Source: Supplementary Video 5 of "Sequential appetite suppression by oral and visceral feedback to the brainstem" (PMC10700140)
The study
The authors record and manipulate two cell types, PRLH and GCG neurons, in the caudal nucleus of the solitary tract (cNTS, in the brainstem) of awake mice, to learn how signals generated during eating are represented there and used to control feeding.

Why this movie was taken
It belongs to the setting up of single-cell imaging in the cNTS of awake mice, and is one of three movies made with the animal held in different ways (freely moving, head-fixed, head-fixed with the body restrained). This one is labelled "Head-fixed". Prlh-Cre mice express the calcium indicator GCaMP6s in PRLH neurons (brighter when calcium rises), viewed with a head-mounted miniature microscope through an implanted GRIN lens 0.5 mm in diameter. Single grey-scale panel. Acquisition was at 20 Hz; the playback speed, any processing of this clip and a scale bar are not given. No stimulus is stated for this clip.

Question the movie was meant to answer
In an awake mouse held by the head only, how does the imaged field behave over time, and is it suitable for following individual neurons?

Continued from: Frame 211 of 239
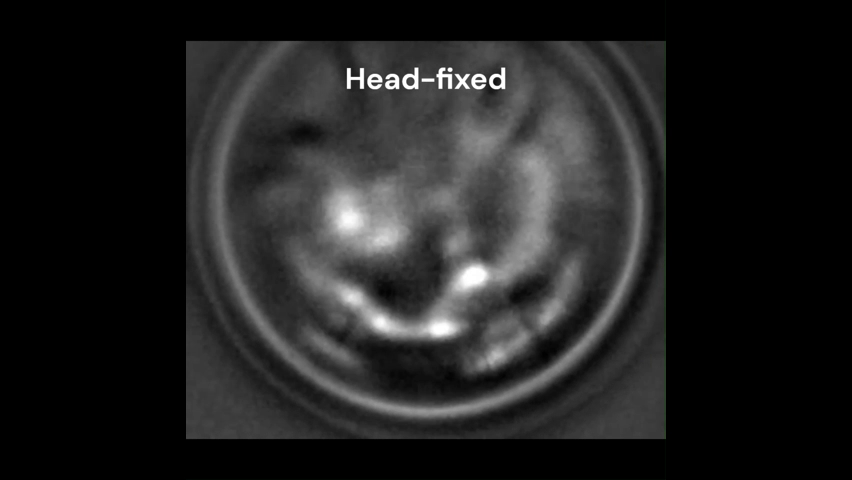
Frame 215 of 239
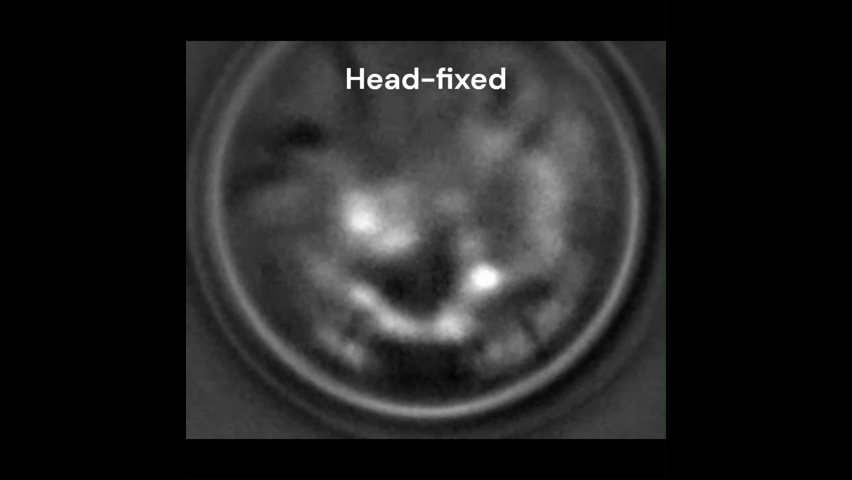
The brainstem slips out of focus once more, still sliding the same way beneath the lens. In one change of camera image both strand cells and the left-hand pair move sideways together by about half a cell's width, while the lens rim moves slightly the opposite way. The lower strand cell travels less and rises a little as the brightest cell sinks a little, so the tissue probably also tilts or deforms.

The left band merges into a streak, the lower strand cell and left-hand pair dim, and the lens-edge band blurs. Meanwhile, the brightest cell stays compact and a spot emerges near the opposite rim. This mixed pattern fits uneven defocus better than a calcium change.

The direction of slide continues from the previous image, so the tissue is being carried across the lens as well as shaken in depth. A continuing body movement such as a twist or struggle would do this. With only one image of the step, neither its speed nor any rhythm can be judged.

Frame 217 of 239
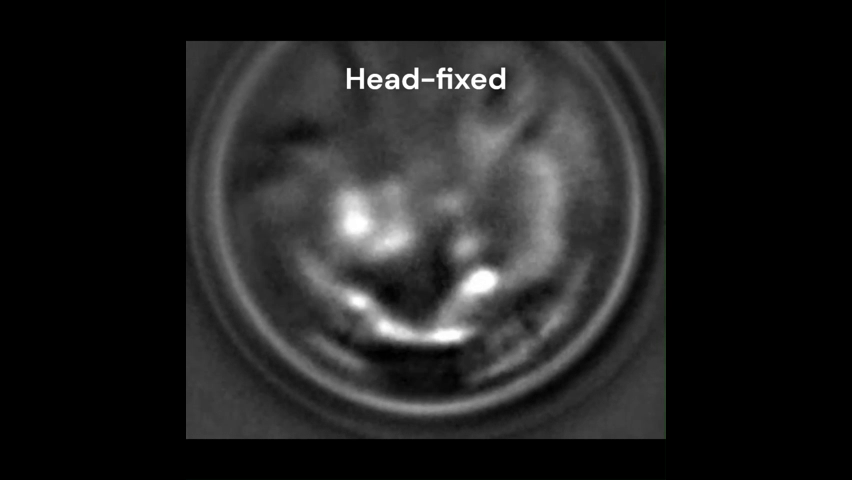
The brainstem rebounds again, bringing the PRLH cells into the sharpest focus so far in a single change of camera image. The left band separates into spots, the left-hand pair becomes brighter and more distinct, and the faint spot above the brightest cell reappears. The lower strand cell drops by nearly half a cell's width and the other main cells by less, while the lens rim rises slightly. Tissue therefore moves against the lens, and the unequal shifts suggest some tilt or deformation too. The cells now sit more than a cell's width from where they began relative to the rim.

Broad sharpening together with this movement fits refocusing better than synchronous firing, although the near-white strand cells could hide a calcium rise. Near the lens edge, rounded patches give way to thin arcs parallel to the rim. GRIN lenses have strong off-axis astigmatism (PMC10838304) and can stretch points this way depending on depth, so the lower strand cell's elongated shape, which I used as a sign of good focus, may be partly optical. Its identity holds, but its shape and brightness remain tied to depth.

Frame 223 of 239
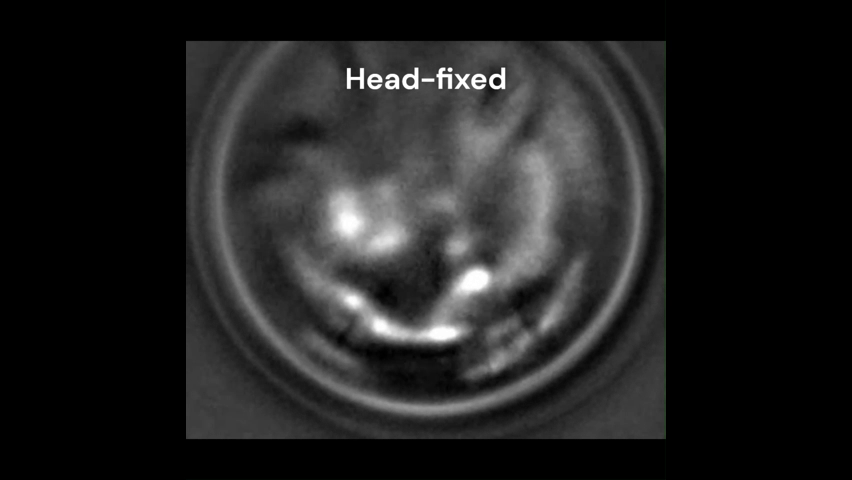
The brainstem slides sideways beneath the lens, partly reversing the large slide of the previous bout, and this time it stays in sharp focus. Both strand cells, the left-hand pair and the left band move the same way by about a quarter of a cell's width, mostly in one change of camera image, then slightly further in the next. The lens rim moves slightly the other way, so microscope movement alone cannot explain it.

The strand cells stay compact and bright, while the faint spot above the brightest cell softens and the lens-edge band becomes brighter and more beaded. These small opposite changes fit slight tilt, although calcium in the band cannot be excluded.

A slide back towards the earlier position without loss of focus looks like tissue relaxing after the disturbance, nominally over 0.1 s at 20 Hz. The cells remain trackable here, and the bout of large excursions may be easing.

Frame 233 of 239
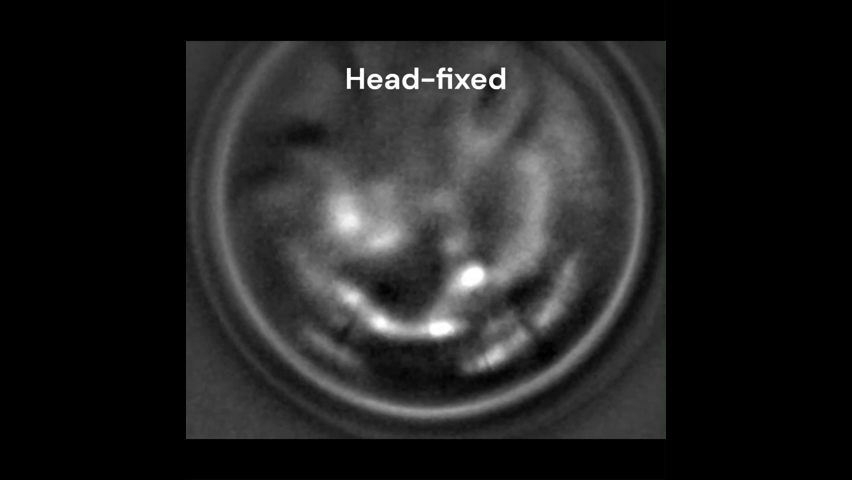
The brainstem is settling into small drifts, and the bout of large excursions eases. The PRLH cells drift over three changes of camera image, nominally 0.15 s at 20 Hz. Early on, the lens-edge band becomes more beaded while the faint spot above the brightest cell softens. The strand cells rise by about a fifth of a cell's width in all, the left-hand pair rises less, and the lens rim drops slightly. Tissue and lens therefore still slide past each other, with slight tilt or deformation.

The left-hand pair and left band end dimmer while part of the lens-edge band brightens. Opposite changes alongside movement fit tilt best, but a modest calcium rise in the band, or a fall in the pair, remains possible.

The cells also keep drifting sideways towards their old position, without reaching it, so the tissue is probably still relaxing after the movement. Every main cell stays identifiable, although its brightness still depends on focus.

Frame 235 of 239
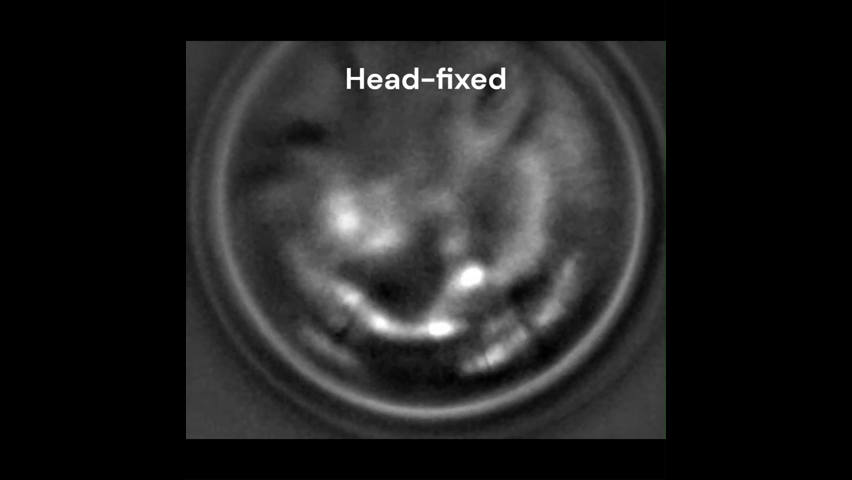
The brainstem barely moves, and the PRLH cells hold the positions they had at the end of the last drift. The two strand cells, the left-hand pair, the spots of the left band and the lens-edge band shift together by only about a twentieth of a cell's width, and their sharpness and brightness stay the same, so the calmer phase continues after the large excursions.

No neuron brightens or dims independently, and the left-hand pair, which had been dimming, holds steady. This is a single change of camera image, nominally 0.05 s at 20 Hz, so it is too short to judge firing and is weak evidence that the tissue has become stable.

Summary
PRLH neurons in the cNTS receive mouth and gut signals during eating. Their firing raises calcium, which brightens GCaMP6s, but recorded brightness also depends on each cell staying in focus beneath the skull-fixed lens. The 239 video frames contain only 79 distinct images, each held for two or four frames. If these are successive 20 Hz samples, the clip covers about 4 s; sampling and playback are not stated, so times are nominal.

The tissue stayed nearly still until frame 65 (about 1.05 s), jolted and blurred at frame 67, and was sharp again by frame 73. A smaller jolt came at frame 107, and wavering in focus grew from frame 139, deepest at frame 161. A sideways slip followed by frame 185 (3.05 s). The largest loss of focus came at frame 197 (3.25 s) and recovered in the next image. Three blurred images then ran together (frames 203, 205 and 209), with focus back at 211, lost at 215 and back at 217 (3.6 s). By frames 233–235 only mild drift remained. I saw no convincing independent calcium transient. The neurons may have been quiet or steadily active, but the clip is short, the strand cells are near saturation and defocus could hide firing. Body movement probably drove the excursions, but the body is not shown.

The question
The movie answers this partly. Holding only the head gives calm stretches in which the main cells can be followed (frames 1–65 and most of 73–137). It does not stop the brainstem moving: frames 67, 161, 197, 203–209 and 215 show changes of focus or tilt, with some cells fading while others stay bright at frames 197 and 203. Aligning frames may correct sideways slips such as frame 185, but cannot restore lost focus. Frames 199, 211 and 217 show that the cells can be found again. The preparation therefore suits intermittent tracking, not continuous single-cell traces.

The companion clips put this in order. The freely moving field shifts and loses focus almost throughout, while the head-fixed, body-restrained field shows no measurable shift and almost constant sharpness. The authors' supplement says the largest artefacts went with lower-body movements and that restraining the torso removed them. That fits the bouts here, though one short clip per condition, with a different-looking field in the restrained clip, cannot show how often they occur. Others also found that brain motion precluded NTS imaging in an awake mouse (PMC9452305).

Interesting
1. PRLH neurons probably lie at several depths. At frame 197 the left-hand pair and the swelling beside the brightest cell stay bright as the left band blurs, and at frame 211 the swelling fades as the rest sharpens. I am fairly confident about the depth differences, less so that each spot is one cell. A focal series under anaesthesia, matched to histology, would test this.

2. The brainstem settles in a different position after movement. At frame 217 the cells sit more than a cell's width from their starting place relative to the rim; by frame 235 they have drifted about halfway back, and the streak near the rim and split lens-edge band remain. A changed posture or slow tissue relaxation could do this; confidence in the shift is good, in the cause only moderate, because microscope tilt could contribute. Body video, neck-muscle recording and a non-calcium red reference marker would separate these.

3. PRLH neurons show no clear activity linked to the movement bout. They may respond little to general body movement, but confidence is low because focus changes could mask responses and the clip ends soon after. Recording with body restraint, a calcium-independent marker and a feeding stimulus as a positive control would test it.

